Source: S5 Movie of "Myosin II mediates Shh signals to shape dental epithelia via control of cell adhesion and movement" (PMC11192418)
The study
The authors ask how the epithelium of the embryonic mouse incisor folds into the tissue beneath it, and test the roles of non-muscle myosin II and Shh signalling using mutants, drugs and live imaging of cultured mandible slices.

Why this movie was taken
It is part of the baseline description of how epithelial cells behave in normal tissue. It shows a close-up of the basal layer in a sagittal slice from a control embryo (K14CreER;R26mT/mG, about E13.0; the methods say dissected at E12.5), with no drug mentioned. Membranes are labelled: green (mGFP) in cells where CreER has recombined the reporter, and their progeny; red (tdTomato) where it has not. Cyan dots were added by the authors to mark followed cells; a white arrow marks a cell feature they follow. Single panel, two-photon microscopy, stacks every 5 min; printed clock (h:min) runs 00:00 to 03:05. Scale bar 10 µm. The exact site in the bud is not stated in the caption.

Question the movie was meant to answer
What does the marked basal cell do over about three hours, and how do its shape and position relative to the basal layer change?

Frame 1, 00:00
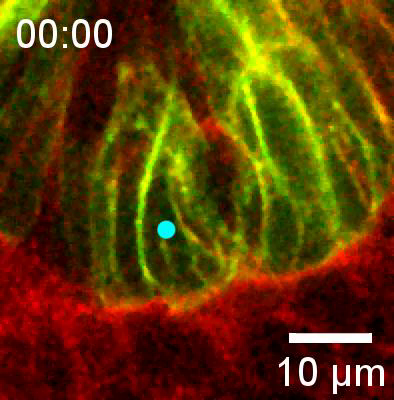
The basal epithelium of the incisor bud is a sheet of tall, packed cells that rest on a basement membrane and face the mesenchyme, with suprabasal cells stacked behind them. In embryonic epithelia generally, basal cells hold this layer through integrin contacts with the matrix below and cadherin junctions with neighbours. They still have to divide, change shape or leave the layer as the tissue grows and folds, and actomyosin supplies much of the force. Mosaic recombination makes single outlines readable: mGFP marks recombined epithelial cells and their progeny, while the mesenchyme carries only tdTomato. The test is whether the marked cell keeps its shape and basal foothold over three hours.

At the start, the marked cell is elongated perpendicular to the tissue border. It has a broad lower body, which probably holds the nucleus, and narrows toward the suprabasal side; its mGFP-labelled flank runs roughly 20–25 µm. Its base reaches close to the mesenchymal border, although finer membranes crossing the lower part make its exact basal contact uncertain; they could be neighbours' edges or its own folds. Neighbours are similarly tall and wedge-shaped, and the border bulges gently around their bases. The marked cell is not rounded, so nothing yet indicates mitosis or exit from the layer.

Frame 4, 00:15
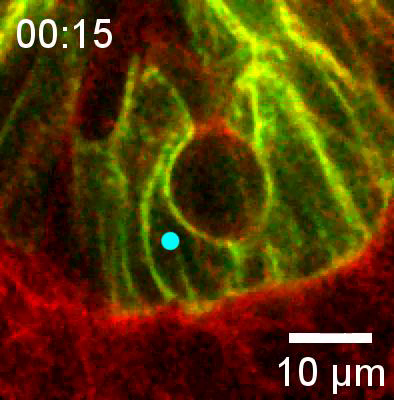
A basal neighbour pressed against the marked cell is rounding up, most likely to enter mitosis. Its narrow, wedge-like profile has already widened by 00:05, and by 00:15 it is a smooth body about 12–14 µm across. In other epithelia, mitotic cells round this way as cortical actomyosin stiffens and internal pressure rises. Membrane labels show no chromosomes, so division is not yet proven, and a small focal shift may exaggerate the early jump. Its suprabasal cap shows mainly tdTomato, so the cell is probably unrecombined and recombined neighbours supply much of its mGFP rim.

The rounded body now sits about 5 µm off the mesenchymal border, with slender membranes beneath it that could be neighbours' feet or its own remaining basal process. The marked cell does not round: its upper part is squeezed into a thin crescent around the neighbour, while its mGFP-labelled flank still runs down to the border, so it probably keeps its basal foothold.

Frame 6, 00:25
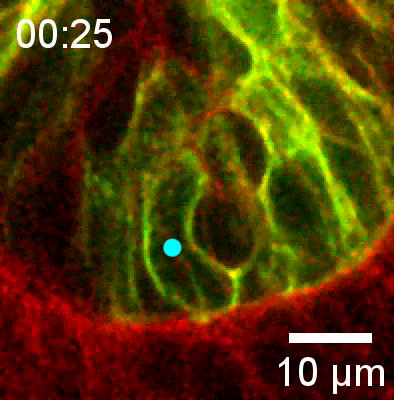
The rounded neighbour divides, confirming that its rounding was mitotic. By 00:20 it has lengthened and is pinched on both flanks, and by 00:25 two lobes spanning about 19 µm lie roughly perpendicular to the mesenchymal border. Ten minutes from sphere to two lobes fits anaphase elongation followed by cytokinesis, in which a ring of actin and myosin II generally constricts the equator. tdTomato signal at the waist supports an unrecombined parent, but oblique membranes there leave it unclear whether the daughters have separated.

This orientation leaves one daughter toward the suprabasal side and one near the basement membrane. The lower daughter tapers to a membrane strand reaching the border, perhaps a retained basal process or just neighbours' junctions, so neither fate is settled.

The marked cell stays undivided. Its squeezed upper part broadens into the space beside the furrow, probably as the mitotic bulge relaxes, while its flank still reaches the border.

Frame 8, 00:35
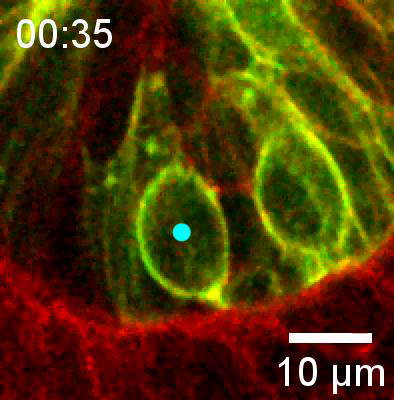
The marked cell is now rounding up, probably to enter mitosis. Its crescent fills out by 00:30 and becomes a smooth oval about 11 by 16 µm by 00:35, more than its dividing neighbour's relaxation would readily explain. Cortical actomyosin and internal pressure probably drive this, as in other mitotic epithelial cells, but without a chromosome marker entry into mitosis is inferred.

Most of its base lifts a few micrometres off the mesenchymal border, yet a bright, mGFP-rich wedge still links one basal corner to it. This may be a retained basal process, although adjoining membranes could contribute.

The earlier division has progressed: a straight tdTomato-labelled boundary now separates its daughters, consistent with a new shared interface. The lower daughter narrows sharply and extends toward the border, probably squeezed between the marked cell and a recombined neighbour on its other side. That neighbour also becomes oval above a narrow base, so it may be entering mitosis too.

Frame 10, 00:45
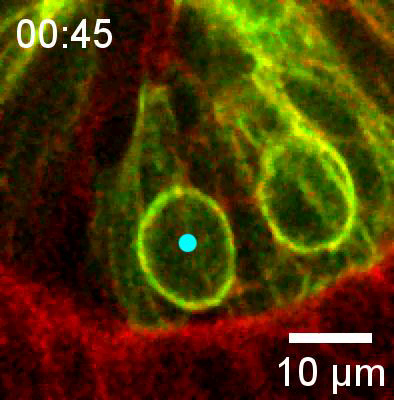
The marked cell goes on rounding, as expected of a cell in or entering mitosis, but most of the shape change is already over. It shortens by only about 1 µm while its middle widens by about half a micrometre, taking its profile from roughly 11 by 16 µm to 12 by 15 µm; the rest of the apparent retreat of its suprabasal end is a shift shared with the tissue border. Cortical actomyosin tension working against internal pressure probably holds this shape, and there is still no furrow.

Its basal foothold becomes harder to see. The mGFP-rich wedge remains at 00:40 above a narrow dark gap, then disappears from this plane by 00:45, leaving a smooth basal edge only 1–2 µm from the border. The cell may have withdrawn the process, or a thin tether may have slipped out of focus. Either way, the body stays close to the border, so this is not evidence of exit from the layer.

The recombined neighbour rounds in parallel. Its narrow base separates from its body by 00:40, and it now sits about 5 µm off the border, above fine membranes of uncertain ownership. This strengthens the case that it too is entering mitosis.

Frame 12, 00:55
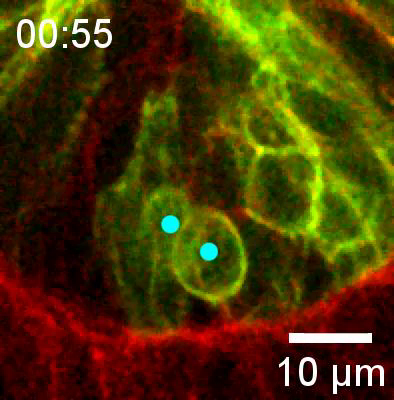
The marked cell divides, confirming that its rounding was mitotic. It takes about 15–20 minutes to round but less than five to furrow: still one smooth body at 00:45, it is notched on its suprabasal and basal sides at 00:50, and by 00:55 the two marked daughters have distinct outlines. A contractile ring of actin and myosin II presumably drives this cleavage.

The daughters initially lie side by side along the border, unlike those of the first division, so both start close to the basement membrane. By 00:55 one sits slightly more suprabasally and looks smaller and dimmer, probably because it lies partly out of this plane. Fine membranes run from beneath that daughter to the border, and a short strand lies below the other. These could be inherited basal processes or neighbours' edges, so renewed basal attachment is unproven.

The recombined neighbour elongates, and a bright membrane then separates two compartments, so it has probably divided too.

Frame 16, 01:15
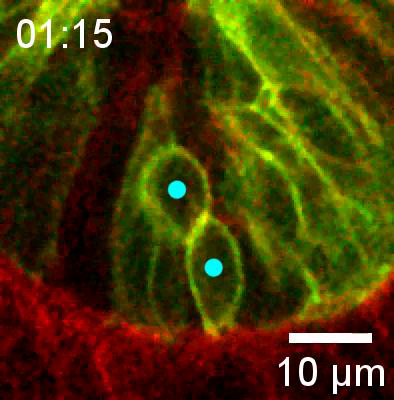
The marked daughters part ways: one re-extends to the basal surface while the other moves suprabasally. The lower daughter loses its post-mitotic roundness, narrowing from about 9 by 12 µm to 7 by 14 µm, with most of the change done by 01:00. It then tapers basally, and by 01:15 an mGFP-rich foot meets the mesenchymal border. Falling cortical tension, squeezing by neighbours and renewed matrix adhesion could all contribute. Whether the foot is new or grew along a retained process is unresolved.

The sister's followed position shifts about 4 µm away from the border, so the initially side-by-side pair becomes stacked. Its outline is lost from this plane at 01:00–01:05, then returns as a clear oval, so part of its path lies in depth. A bright shared interface still joins the sisters. Fine membranes below the upper daughter could include its own basal process, so lasting exit from the basal layer is unproven.

The dividing recombined neighbour's progeny also lengthens into a basally tapered wedge by 01:05.

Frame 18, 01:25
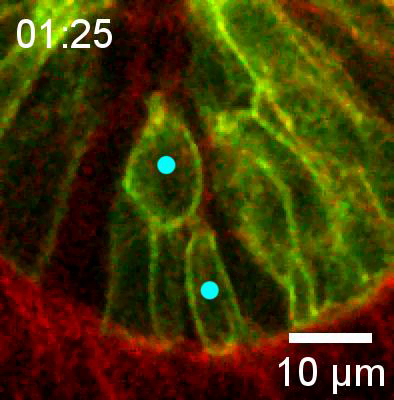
The marked daughters separate further: the upper one moves deeper into the suprabasal side while the lower one settles into a basal-cell shape. Their marked positions spread from about 10 to 16 µm apart. The broad bright interface shrinks to a small contact at 01:20, then gives way to a narrow gap by 01:25, consistent with junction remodelling or a neighbour intruding, although a connection could persist out of plane.

The lower daughter slims to about 5 µm across, and its pointed foot broadens against the border, so its foothold now looks secure. Integrin adhesion and crowding probably both help. The border beneath it also shifts outward by about 2–3 µm, so much of its apparent basal movement is shared with the tissue.

The upper daughter enlarges in profile and gains a narrow suprabasal tip, so it too is losing mitotic roundness. A membrane closes its underside, making the strands below more likely neighbours' edges, but a thin basal process outside this plane remains possible.

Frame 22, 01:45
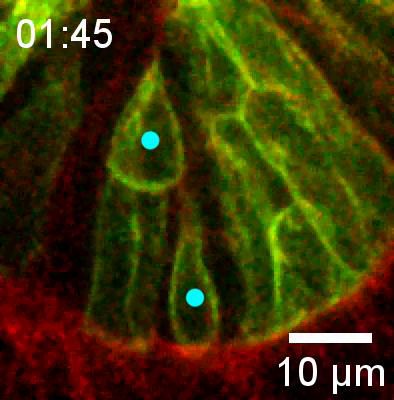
The upper marked daughter keeps moving suprabasally while its sister holds its basal foothold, so the pair is taking up different positions in the epithelium. The upper cell's underside retreats steadily, from about 14 to 18 µm off the mesenchymal border, at roughly 1 µm per 5 minutes. It becomes a teardrop with a sharp suprabasal tip and a smooth, rounded rear, at nearly constant length and width, so it is displaced rather than simply stretched. Active migration, pulling at the tip or crowding from the tall cells below could each drive this. No basal process shows in this plane, which favours detachment, though a thin one could lie outside it.

The lower daughter turns flask-shaped: its base stays broad against the border, while its suprabasal end narrows into a thin neck toward its sister. The broad part probably holds the nucleus. The faint upper neck may partly be neighbours' membranes, so whether the sisters still touch is unresolved.

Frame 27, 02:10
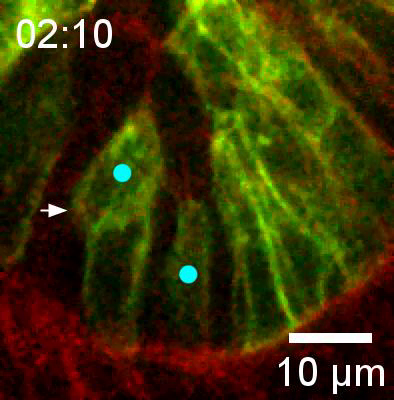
The upper marked daughter reverses course and heads back toward the basement membrane, so its suprabasal displacement was not a committed exit. It pauses until about 01:50; its smooth rear then flattens, and by 01:55 it has a corner at the arrow, on the side away from its sister. The underside becomes oblique and uneven by 02:05–02:10, now about 15 µm off the mesenchymal border instead of 18. The suprabasal tip follows from 02:00, retracting about 5 µm, so the cell body moves rather than merely stretching. The new corner may be the start of a basal protrusion pushing between neighbours, with actomyosin pulling in the rear, though crowding could also drive it. No connection to the border is certain; membranes below could be neighbours' edges.

The lower daughter's outline fades from 01:50 and its suprabasal end looks blunter, probably because it lies partly out of plane, so its foothold can no longer be judged. The sisters' marked positions close from about 20 to 15 µm apart.

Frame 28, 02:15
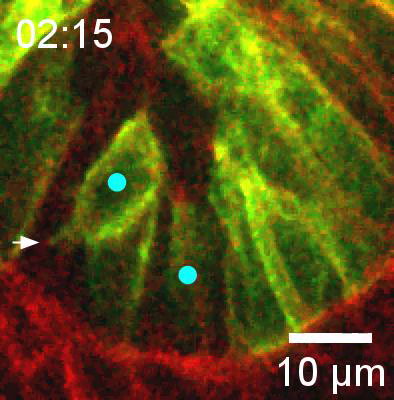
The upper marked daughter extends a thin process toward the basement membrane, strengthening the idea that it is returning to the basal layer. The blunt corner at 02:10 becomes a tapered, faintly mGFP-labelled tip at the arrow, about 4–5 µm farther along in five minutes. The followed body position shifts only 1–1.5 µm the same way, and much of that is shared with the surrounding tissue. The process therefore leads while the body stays almost in place. This fits actin-driven protrusion between neighbours, which adhesion at the tip and rear myosin II contraction could then follow, though neither molecule is labelled here. The whole view, mesenchyme included, is abruptly brighter by more than half in both labels, so part of the process may have been present but too faint to see before.

The tip heads for a stretch of border away from its sister, on the far side of the tall neighbour beneath the cell, and still seems about 5 µm short. Renewed basal contact is thus not shown. The lower daughter remains faint, leaving its foothold unresolved.

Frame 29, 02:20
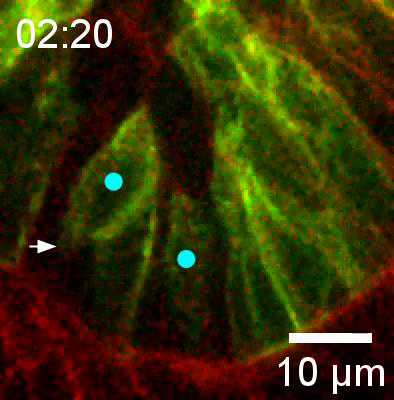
The upper marked daughter keeps its basally directed corner, but its thin process does not advance further. The fine mGFP-labelled tip seen at 02:15 is replaced by a broader, fainter end about 1 µm shorter, and the arrow now sits about 2 µm back toward the cell body. The suprabasal tip stays put and the followed body position barely moves. The protrusion may be partly retracting, as exploratory protrusions often do, or filling out at its base as cytoplasm flows in behind the leading edge. However, the view has only fallen back from the unusually bright 02:15 image to its earlier level, so a thin, weakly labelled tip may still be there, unseen, and retraction is not established.

Renewed basal contact is therefore still not shown, and the previous interval's fast extension should not be read as steady progress.

The lower daughter's followed position shifts about 2 µm suprabasally, but its outline is too faint to tell whether its body, or its foothold, has changed.

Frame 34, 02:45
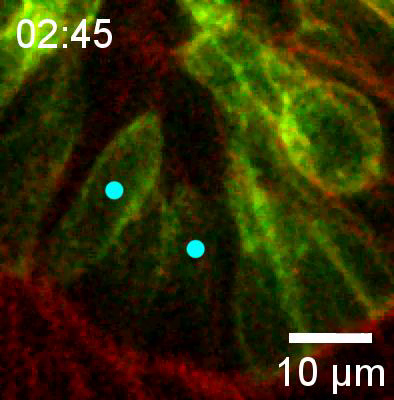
The upper marked daughter resumes its return, growing into a basally tapering cell that almost reaches the basement membrane. Its basal corner first stalls, holding its place at 02:25 with a blunt end. By 02:30 it is advancing again, at about 1 µm per five minutes, and by 02:45 both flanks run faintly to within a few micrometres of the mesenchymal border, perhaps touching it. The corner gains about 4 µm while the body moves only about 1 µm, so the cell lengthens from roughly 19–20 to 22–23 µm and slims, and protrusion still leads. This steady advance suggests probably actin-driven growth between neighbours. Integrin adhesion could then stabilise the tip, but firm attachment is unproven because it is so dim.

Its sister remains too faint to judge its foothold.

A recombined neighbour on the sister's far side rounds from about 02:30 into an oval about 11 by 13 µm by 02:45, well off the border. It is probably entering mitosis, though no furrow shows. Fine membranes beneath could be its basal process or neighbours' edges.

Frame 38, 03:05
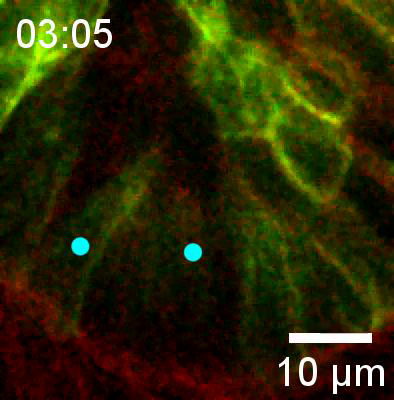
The upper marked daughter completes its return, bringing its body down behind the protrusion and reinserting between basal neighbours. Its followed position shifts about 8 µm basally, with a pause at 02:50–02:55 and more than 5 µm of the movement after that. From 03:00 its mGFP-labelled flank runs to the mesenchymal border, while its suprabasal end retreats and thins. This fits a leading process gaining matrix adhesion before actomyosin pulls the nucleus and rear after it, though crowding could help. The border itself moves outward by only about 1 µm, mostly before 02:55, so the later movement belongs to the cell. Contact now looks convincing, but integrin attachment is inferred. A thin process outside the plane may have persisted throughout, so the earlier lean toward detachment is weakened.

The sister barely moves and stays too dim to judge its foothold, but the pair now lie side by side about 14 µm apart, with neighbouring tissue between them.

The rounded recombined neighbour divides too: it resolves into two rounded outlines by 02:55, and the lower one starts tapering basally.

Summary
The basal layer of the incisor epithelium stays dynamic while keeping its border with the mesenchyme: tall cells round up, divide, and their daughters find places between neighbours. An adjacent cell divided first (about 00:15–00:25). The marked cell then rounded, with its body slightly off the border (00:30–00:45), and split at 00:50–00:55. One daughter tapered and showed a basal foot by 01:15. The other moved suprabasally until about 01:45, its underside reaching roughly 18 µm from the border. It then turned back: a basally directed corner appeared at 01:55, a thin process at 02:15, a stall at 02:20–02:25, and steady extension of about 1 µm per five minutes to 02:45. Its body followed by 03:05, placing it about 14 µm beside its sister. Cortical tension during rounding, and protrusion followed by matrix adhesion and rear contraction during return, would explain this sequence, but the movie labels only membranes. Crowding and outward movement of the border may also have contributed, although the border hardly moved during the final descent.

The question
The marked basal cell rounds, divides, and yields two daughters that take different routes. One quickly regains a tall, basally tapered shape; the other moves suprabasally, then extends toward the border and reinserts. The movie answers this partly, though clearly for the main sequence. Rounding is plain at 00:35, division at 00:50–00:55, stacked daughters at 01:15–01:25, the leading process at 02:15 (in an unusually bright image), and the return at 02:45–03:05. Final contact is convincing but dim. Whether the returning daughter ever fully left the basement membrane is unresolved, because a thin process could lie outside this plane, and its sister's foothold cannot be judged after about 01:50.

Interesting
1. Sisters end up separated by neighbouring tissue. Division followed by reinsertion could therefore rearrange the basal layer as the bud grows; in intestinal organoids, daughter reinsertion is often accompanied by basal neighbour exchange and occasionally separates sisters [PMC12324399]. I am fairly sure of the separation in this plane, less of lost contact in depth. Sparse clonal labelling with three-dimensional tracking would test it.

2. Initial sister placement did not predict the route: the marked daughters began side by side along the border, then stacked, then realigned. In another movie of this study, a daughter of a vertical division also re-enters behind a basal protrusion, so re-entry is not tied to one orientation. In intestinal organoids too, spindle orientation is a poor guide to sister separation, and tethering by basal processes contributes [PMC5702049]. With one well-followed pair here, confidence is low. Measure spindle angle, inherited basal processes and later position across many divisions.

3. At least four divisions seem to occur in this small field, three by 00:55 and one by 02:55. Division or relaxation of one cell might prompt neighbours to divide, as might shared growth signals; chance is equally possible. A cell-cycle reporter, compared with randomised division times, would test clustering, and laser ablation of a rounding cell would test mechanical coupling.

